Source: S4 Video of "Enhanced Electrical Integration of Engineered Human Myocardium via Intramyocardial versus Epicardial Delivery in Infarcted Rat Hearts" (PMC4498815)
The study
The authors put human embryonic stem cell (hESC)-derived cardiomyocytes into athymic rat hearts four days after an ischemia/reperfusion injury. They compare three forms of delivery: dispersed cells or small micro-tissue particles injected into the left ventricular wall, and tissue patches sutured onto the outer surface.

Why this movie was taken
It is the dispersed-cell example (10 million cells injected per heart). Four weeks after implantation the heart was removed, perfused on a Langendorff apparatus at 37°C, and treated with BDM to stop mechanical contraction. Only the human cells carry the calcium sensor GCaMP3 (brighter when calcium rises); the rat tissue does not express it. The view is a single greyscale fluorescence panel, taken with a CCD camera on an epifluorescence stereomicroscope, at the heart's spontaneous rate without pacing. The host ECG was recorded alongside but is not visible in the frames supplied. The cell line used here (H7 or RUES2), frame interval and scale are not given.

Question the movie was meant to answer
What is the calcium activity of the grafted human cells over time, and how does it relate to the host heart's electrical rhythm?

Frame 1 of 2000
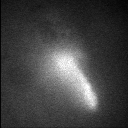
Human cardiomyocytes have survived four weeks in this injured rat heart as a compact graft: GCaMP3, which only they carry, marks a rounded mass continuing into a narrow band, while the surrounding rat muscle stays nearly dark. The band's edge is fairly crisp, so that part probably lies near the epicardium. The rounded end and the haze beside it probably come from deeper cells whose light scatters through host tissue or scar. The elongated form may follow the needle track or the infarct border, but one frame cannot decide.

In a working cardiomyocyte, an action potential opens L-type calcium channels, the entering calcium triggers release from the sarcoplasmic reticulum, and SERCA and the sodium-calcium exchanger then clear it. GCaMP3 reports that rise and fall; BDM blocks the crossbridges, so brightness changes should reflect calcium more than movement. The experiment asks whether host excitation reaches the graft through gap junctions, giving one transient per host beat, or whether scar isolates it and it fires by its own automaticity or stays silent.

The graft is bright along its whole length now, which could be a shared calcium transient or simply resting sensor fluorescence in a dense cell mass. Later frames must supply the baseline, and coupling needs the ECG.

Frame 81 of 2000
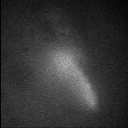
The human graft is firing whole-tissue calcium transients, which settles the earlier question: at the start it was caught at high calcium, not at rest. GCaMP3 is low at frame 37, clearly up by 43 and brightest of the sampled moments near 48, then fades to near-baseline by about 70-75 and stays low at 81. The rise takes about 11 frames or fewer and the fall more than 20. This asymmetry fits abrupt calcium entry and store release followed by slower clearance through SERCA and the sodium-calcium exchanger, although GCaMP3's own slow kinetics probably lengthen the decay.

The rounded mass and the band brighten and dim together while the graft's outline holds still, so this is calcium rather than motion. The cells therefore probably share one electrical trigger through gap junctions, with no spread resolvable at this sampling. A graft pacemaker or the host could supply that trigger; only the ECG can separate them.

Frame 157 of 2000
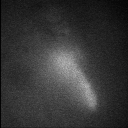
The human graft fires two more calcium transients in which the whole graft takes part, so its cells are excited repeatedly and clear most of the load each time. GCaMP3 turns up just after frame 81, peaks near 89 and is low again by 113-119; it is rising by 124, brightest around 130-133, and has lost about nine tenths of the transient by 157. This again means a rise of about 10 frames and a fall of more than 25. Return to a similar floor argues against calcium overload or a stalled, tonic rise.

The peaks near 46, 89 and 132 lie about 43 frames apart, and the graft was already close to a peak at frame 1. The rhythm is therefore near 43 frames, with no beat missing so far.

The mass and band still rise together, consistent with electrically coupled cells. Regular firing alone would suit either host capture or an intrinsic pacemaker; matching each transient to an ECG beat is the test.

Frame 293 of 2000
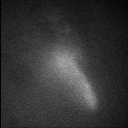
The human graft fires three more whole-tissue transients, and they tighten both the shape of the beat and its rhythm. In the last one GCaMP3 is low at frame 249, already near its maximum by 255, brightest near 260 and close to its floor by 287-293. Most of the rise takes about six frames, against a decay of nearly 30 that continues until the next trigger: near-synchronous calcium release throughout the graft, then slower removal and sensor unbinding. The mass and band rise together, so no conduction direction can be read.

The upstrokes near 168, 211 and 253 follow the one near 126 at steady steps of about 42-43 frames, so the graft has kept one rhythm without a dropped beat.

The floor matches frame 157 closely, so the cells still clear each load without visible calcium build-up. Steadiness is compatible with host capture but does not prove it, since a graft pacemaker could keep similar time.

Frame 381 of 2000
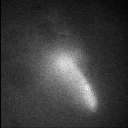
The human graft fires two complete calcium transients and starts a third, so successive beats are now followed directly. After a beat peaking near 301, GCaMP3 is just turning up at frame 337, is brightest near 343-345 and is clearly falling by 353. About a fifth of the transient remains at 365, and the floor comes only near 375-377, just before the cells light up again by 381. The upstrokes lie about 42-43 frames apart, which excludes an 81-frame cycle.

The decay therefore takes about 30 frames and fills nearly all the time between beats, with little or no flat rest. SERCA and sodium-calcium exchange probably clear most of each load before the next trigger, but the slow sensor may hide when the cytosol itself reaches rest.

Mass and band rise together again, as expected of well-coupled cells. This regularity still fits either host capture or a graft pacemaker; beat-by-beat comparison with the ECG must decide.

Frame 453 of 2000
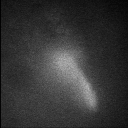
The human graft keeps its rhythm, clearing the beat that was rising at frame 381 and then firing another whole-tissue calcium transient. GCaMP3 is low at 409-415, slightly up by 420, strongly up by 425 and brightest near 431, then fades until only about an eighth of the transient is left at 453. The upstrokes near 381 and 423 lie about 42.5 frames apart, with no sign of a dropped beat.

The decay is still under way more than 20 frames after the peak, but it reaches a similar floor before each trigger, so calcium removal is keeping pace with excitation. Mass and band are already lifting together at 420, which probably reflects fast spread through gap junctions; no leading site can be read.

The beats peaking near 385 and 429 reach the same brightness within about 1%, so there is no strong-weak alternation here. The ECG is still needed to tell whether the host or a graft pacemaker sets this rhythm.

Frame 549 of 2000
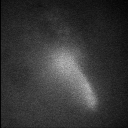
The human graft fires two more beats at its established pace and is just starting a third: its cells release calcium together, clear it, and are triggered again. After a beat peaking near 473, GCaMP3 is low at frame 505, near its maximum by 511, still very bright at 516, about half faded by 527 and close to its floor by 538-545. The upstrokes near 466 and 508 continue the cycle of about 42.5 frames.

The lift of both mass and band at 549 is small but clear: the signal was still falling at 545 and has turned upward about 40 frames after the foot of the last upstroke, when the next trigger is due.

Calcium again returns to a similar floor before re-excitation, so reuptake and extrusion are probably still keeping up. Mass and band are already bright together at 511, so excitation probably crosses the graft within a few frames. The steady cycle still does not identify its driver, host or graft pacemaker.

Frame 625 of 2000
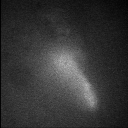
The human graft completes the beat that was starting at frame 549, peaking near 557, then fires another whole-tissue calcium transient and clears about nine tenths of it by now. GCaMP3 is low at frames 581-587, partly up at 592, near its maximum by 597 and brightest around 600-603, then fades through 609-619 to near its floor at 625. Mass and band are both already lifting at 592, so the graft still behaves as one coupled unit with no readable leading site.

The two upstrokes, near 551 and 594, are again about 42-43 frames apart. From the first full beat to this one the graft completes 13 cycles averaging 42.6 frames, none dropped or added. The rhythm therefore has little drift, and the floor has not risen.

With a frame interval, this cycle would become a rate to compare with a perfused rat heart, usually faster than isolated hESC-cardiomyocytes. Without that interval or the ECG, the driver stays undetermined.

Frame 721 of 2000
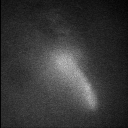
The human graft fires two more whole-tissue calcium transients, clears them, and is entering the next. After a beat peaking near 645, GCaMP3 is low again at frame 677, strongly up by 683 and brightest near 686-688. It is already falling at 693, holds about a fifth of the transient at 705 and reaches its floor near 715-717, before a small, clear lift in both mass and band at 721. That lift comes about 42 frames after the foot of the last upstroke, when the next trigger is due, so it is a beat onset.

The upstrokes near 637 and 680 keep the pace of about 43 frames. Peak and floor resemble earlier beats, suggesting that sarcoplasmic reticulum refilling and calcium extrusion stay balanced, without visible run-down.

Most of the graft's rise fits within about six frames, again consistent with rapid gap-junctional spread or near-simultaneous activation from several sites. Neither possibility identifies the driver without the ECG.

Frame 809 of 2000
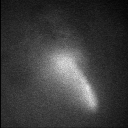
The human graft completes the beat that was starting at frame 721, peaking near 729, fires another whole-tissue calcium transient and is already well into a third. GCaMP3 is partly up at frame 765, near its maximum at 771-773, fading by 776 and through 781-793 and near its floor at 798-803, then strongly up again at 809. The three upstrokes, near 722, 765 and 808, are about 43 frames apart.

Frames 721, 765 and 809 lie 44 frames apart and catch the cells just rising, partly risen and strongly risen. Each sample therefore lands slightly later in the beat, so the cycle is just under 44 frames and the trigger is steady over these beats.

The cells reach their floor only briefly before re-excitation, yet that floor has not visibly risen, so SERCA and sodium-calcium exchange are probably still keeping pace. Mass and band are both partly up at 765, again with no readable leading site. A steady host rhythm or a stable graft pacemaker could produce this; the ECG must decide.

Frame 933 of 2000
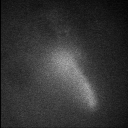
The human graft completes the beat rising at frame 809 and fires two more, each an abrupt whole-tissue calcium transient that is mostly cleared before the next is due. In the last, GCaMP3 is low at frame 889, near its maximum by 895-897 and brightest around 900, then falls fastest between 905 and 917. A late tail carries off the last sixth or so of the transient from 922 to 933, without levelling off. Release therefore outpaces clearance as before, and the tail could reflect slow removal or sensor unbinding. The next upstroke is due about now, and 933 is still the lowest point of this beat.

The upstrokes near 808, 851 and 894 are 43 frames apart, and 20 cycles since the first full beat average 42.7 frames, with none dropped. Peak brightness also holds up, so the cells show no obvious run-down of calcium handling.

Mass and band again rise together. Such steadiness suits a stable host rhythm, but a stable graft pacemaker remains possible.

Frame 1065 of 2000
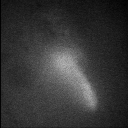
The human graft fires three more whole-tissue calcium transients, clears each, and is starting the next. After beats peaking near 941 and 987, GCaMP3 is modestly up at frame 1021, near its maximum by 1027-1032, falling through 1037-1043, about a fifth of the transient above its floor at 1049 and at that floor by 1059-1061, before mass and band lift together again at 1065. That lift resembles the onset at 1021, 44 frames earlier, so it is the next upstroke.

The upstrokes near 937, 980 and 1023 are 43 frames apart, and 23 cycles since the first full beat average 42.7 frames, so the trigger has little drift. Similar peaks and floor suggest that sarcoplasmic reticulum refilling and calcium extrusion remain balanced.

A steady graft rhythm need not mean one transient per host beat: poorly coupled cells can follow every second beat just as regularly. The ECG must separate 1:1 capture, 2:1 capture and an independent pacemaker.

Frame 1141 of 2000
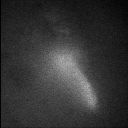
The human graft completes the beat starting at frame 1065, peaking near 1073, then fires another whole-tissue calcium transient and clears about nine tenths of it by now. GCaMP3 is low at frames 1097-1103, partway up at 1108 and near its brightest by 1113, then fades through 1119-1130, still holds about a fifth of the transient at 1135 and is near its floor by 1141. The cells therefore load with calcium within about 10 frames and need over 25 to remove most of it, as in earlier beats.

The upstrokes near 1066 and 1109 are 43 frames apart. From the first full beat to this one the graft completes 25 cycles averaging 42.7 frames, so the pace is unchanged.

At 1108 the mass and band are both partway up to a similar degree. That mid-rise view limits any activation delay along the graft to a few frames at most, as expected of cells joined by gap junctions or activated from several sites. It does not show whether the rat heart supplies the trigger.

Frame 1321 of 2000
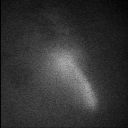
The human graft fires four more whole-tissue calcium transients and is back at its floor, with the next trigger due about now. In the last, GCaMP3 is low at frame 1277, strongly up by 1283 and brightest near 1288, then falls mostly between 1293 and 1305 and loses its last seventh or so between 1310 and 1321. Entry and store release therefore fill the cytosol within about 10 frames, while three quarters of the signal clears in just under 20 and the rest trails off until the next beat.

The upstrokes near 1152, 1195, 1238 and 1281 are each about 43 frames apart, and 29 cycles since the first full beat average 42.8 frames. No beat is dropped or added, so nothing has reset the rhythm.

Mass and band rise and fade together, again without a readable leading site. Stable timing favours a steady driver but cannot identify it as host or graft.

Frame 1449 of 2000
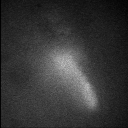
The human graft fires three more whole-tissue calcium transients, clears them, and is starting the next. In the last, GCaMP3 is low at frame 1405, well up by 1411 and brightest near 1416, then fades through 1421-1433 to near its floor by 1438-1445. The small lift of both mass and band at 1449 comes when the next trigger is due and reverses a falling signal, so it is a beat onset rather than noise.

The upstrokes near 1324, 1366 and 1409 are about 43 frames apart, and 32 cycles since the first full beat average 42.8 frames with none dropped. The driver therefore shows little net drift.

Mass and band are similarly raised at 1411, again leaving no readable leading site. Calcium cycling holds up under BDM, although in other optical-mapping work this drug has been associated with electrophysiological changes of its own (PMC10952556), so transient size and timing may not match the undrugged heart. Host or graft control still needs the ECG.

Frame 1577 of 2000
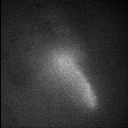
The human graft completes the beat starting at frame 1449, fires two more whole-tissue calcium transients, clears them, and is starting the next. In the last, GCaMP3 is low at frame 1533, strongly up by 1539 and brightest near 1544, then fades through 1549-1561 to near its floor by 1566-1573. Mass and band both lift slightly at 1577, when the next trigger is due.

These samples fall 128 frames after those of the beat at 1405-1449 and catch the cells at nearly the same stages: low, well up, peak, decay and slight lift. The upstrokes near 1452, 1494 and 1537 make that three cycles of about 42.7 frames. The repeated slight lift also strengthens the reading of frame 1449 as a beat onset.

The cells come within a tenth of their floor for only about 10 frames and are still dimming then, yet that floor has not visibly risen, so SERCA and sodium-calcium exchange probably still balance each load. No leading site is readable, and such regularity cannot separate host capture from a graft pacemaker without the ECG.

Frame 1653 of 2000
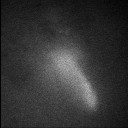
The human graft completes the beat starting at frame 1577, peaking near 1585, then fires another whole-tissue calcium transient and has cleared about nine tenths of it by now. GCaMP3 is low at frames 1609-1615, slightly up at 1620 and at its brightest around 1627-1631, then fades through 1637-1647 to near its floor at 1653. The upstrokes near 1580 and 1622 are about 42-43 frames apart, and 37 cycles since the first full beat average 42.8 frames with none dropped.

Mass and band are both lifting at 1620, so any activation delay between them is again too short to read. The haze beside the mass brightens and fades with it, as scattered graft light would, and even tissue well away from the graft pulses faintly in time. Scatter therefore explains the haze, but it may come from deep graft cells or simply from the visible mass. The driver, host or graft pacemaker, still cannot be identified without the ECG.

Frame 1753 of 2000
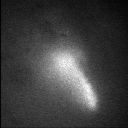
The human graft fires a beat peaking near 1671, completes another, and is well into a third, giving a run of successive beats. GCaMP3 is already strongly up at frame 1709 and brightest near 1715, then fades through 1720-1731 to near its floor by 1737-1747. By 1753 it is almost back at peak brightness, so most of the new rise takes about six frames or fewer. The cells are already slightly brighter at 1753 than at 1709, 44 frames earlier, so the cycle is just under 44 frames; the upstrokes near 1665, 1707 and 1750 put it at 42-43.

The peaks near 1671 and 1715 reach similar brightness, and the beat at 1753 is on course to match them, which is evidence against marked strong-weak alternation here. Sarcoplasmic reticulum stores therefore probably refill enough between triggers for a full release. Mass and band rise together again, but equal, regular transients would also follow 2:1 host capture or a graft pacemaker, so the ECG remains decisive.

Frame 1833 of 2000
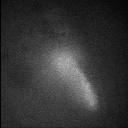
The human graft completes the beat rising at frame 1753, fires the one that directly follows, clears it, and is entering another. GCaMP3 is low at frame 1789, strongly up by 1795 and brightest near 1800, then fades through 1805-1817 to near its floor by 1822-1829. Mass and band lift slightly but clearly at 1833, when the next trigger is due, so this is a beat onset.

The peaks near 1715 and 1800 lie 85 frames apart, with the beat peaking near 1757 between them, and 41 cycles averaging 42.7 frames now separate this beat from the first full one. All three successive beats reach the same peak within about 4% of the transient. This is further evidence against marked strong-weak alternation: the sarcoplasmic reticulum probably refills enough for each release, even though the cells rest only briefly near the floor. Neither the steady timing nor the equal size reveals whether host or graft sets the rhythm.

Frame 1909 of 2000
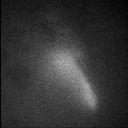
The human graft completes the beat starting at frame 1833, peaking near 1841, then fires another whole-tissue calcium transient and has cleared about nine tenths of it by now. GCaMP3 is still settling at frame 1865, lowest at 1871, slightly up by 1876 and brightest around 1883-1887, then fades through 1893-1903 to near its floor at 1909. The upstrokes near 1835 and 1878 are about 42-43 frames apart, and 43 cycles since the first full beat average 42.7 frames.

Mass and band are both lifting at 1876, so any activation delay across the graft again stays too short to read. A graft excited through a marginal host connection might drop beats; every expected beat so far is present, so no such failure has occurred. That fits reliable host capture, at 1:1 or a fixed ratio, or a stable graft pacemaker, and only the ECG can choose.

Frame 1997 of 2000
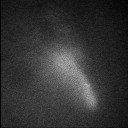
The human graft ends the movie as it began, firing whole-tissue calcium transients and clearing each one. After a beat peaking near 1925, GCaMP3 is low at frame 1953, slightly up at 1959, strongly up by 1964 and brightest near 1969, then fades through 1975-1986 to near its floor by 1991-1997. The upstrokes near 1920 and 1963 are about 43 frames apart and complete 45 cycles averaging 42.7 frames since the first full beat, with none dropped or added.

Mass and band both begin to lift at 1959, so the graft still behaves as one electrically coupled unit with no readable leading site. The signal has dimmed by about 3% over the movie, but tissue outside the graft dims equally, so bleaching or illumination drift is likelier than run-down. Sarcoplasmic reticulum release, SERCA reuptake and sodium-calcium exchange probably stayed balanced throughout.

The movie therefore shows a living, excitable graft with a steady rhythm. Host capture at 1:1 would explain this well, but 2:1 capture or a stable graft pacemaker would too; aligning each upstroke with the recorded ECG must decide.

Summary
Human cardiomyocytes survived four weeks in this rat heart as a compact graft that fires regular calcium transients. In such cells, an action potential opens L-type channels and triggers sarcoplasmic reticulum release; SERCA and sodium-calcium exchange then clear the load. GCaMP3 reports this cycle with contraction blocked. The graft is near peak calcium at frame 1 and near its floor at 453, 933 and 1997. The whole movie holds 47 evenly spaced transients, one every 42.7 frames on average, with no dropped or extra beat; the cycle wanders only slowly, between about 42.5 and 43 frames. Each transient rises within about 10 frames, is half gone about 12 frames after its peak, and has lost nine tenths after about 26, still falling when the next beat begins. The sensor probably lengthens this fall: purified GCaMP3 releases calcium at about 5 per second at 37°C (PMC4630588), a half-time near 0.13 s. Mass and band reach half-rise within about 0.4 frame of each other in every beat, consistent with gap-junctional coupling. There is no strong-weak alternation. Brightness falls about 3% overall, inside and outside the graft alike, which points to bleaching or illumination drift rather than run-down, so calcium release and removal probably remained balanced.

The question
The movie partly answers the question. It clearly shows that the grafted cells fire repeated transients at a steady rhythm: the rises at 337-343, 1097-1113 and 1953-1969 show individual beats, and those near 338 and 381, or 1707 and 1750, show successive ones. It does not show how these transients relate to the host rhythm, because the ECG is absent from the frames supplied. Host capture at 1:1 would explain the regularity, but 2:1 capture or a stable graft pacemaker could too. Coupling cannot be assumed: in guinea pig hearts injected 10 days after injury, about 60% showed some 1:1-coupled graft (PMC7523067). The unknown frame interval also prevents conversion to a heart rate. Aligning each upstroke with the ECG would decide.

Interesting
1. The cycle length barely varies over 47 beats, but this is not evidence of host capture. In the study's companion recordings, the patch graft described as uncoupled from the host beats even more regularly (cycle varying by under 1%), while the particle graft described as 1:1 coupled varies by about 8%. I am sure of the regularity, not its cause. Pacing the host at several rates, or briefly interrupting conduction, would show whether the graft follows.

2. The graft remains brighter than surrounding tissue even at its floor (453, 933, 1997). Dense cells with resting sensor fluorescence probably explain most of this, but incomplete decay contributes too: the signal is still falling at each new upstroke, and extending its curve puts the resting level roughly 15-20% of a transient lower. Raised diastolic calcium and slow sensor unbinding would look alike here. Slower pacing with a faster or calibrated calcium indicator could separate them.

3. The crisp band and diffuse mass activate together, with both lifting at 592, 1108 and 1620. On average the mass reaches half-rise about 0.1 frame before the band, too little to read as a conduction direction when scattered light mixes the signals. They could form one coupled graft or be separate clusters driven by the host. Synchrony at this sampling is certain; continuity is not. Faster mapping of the same heart, then serial sections stained for human cells and connexin-43, could test both possibilities.

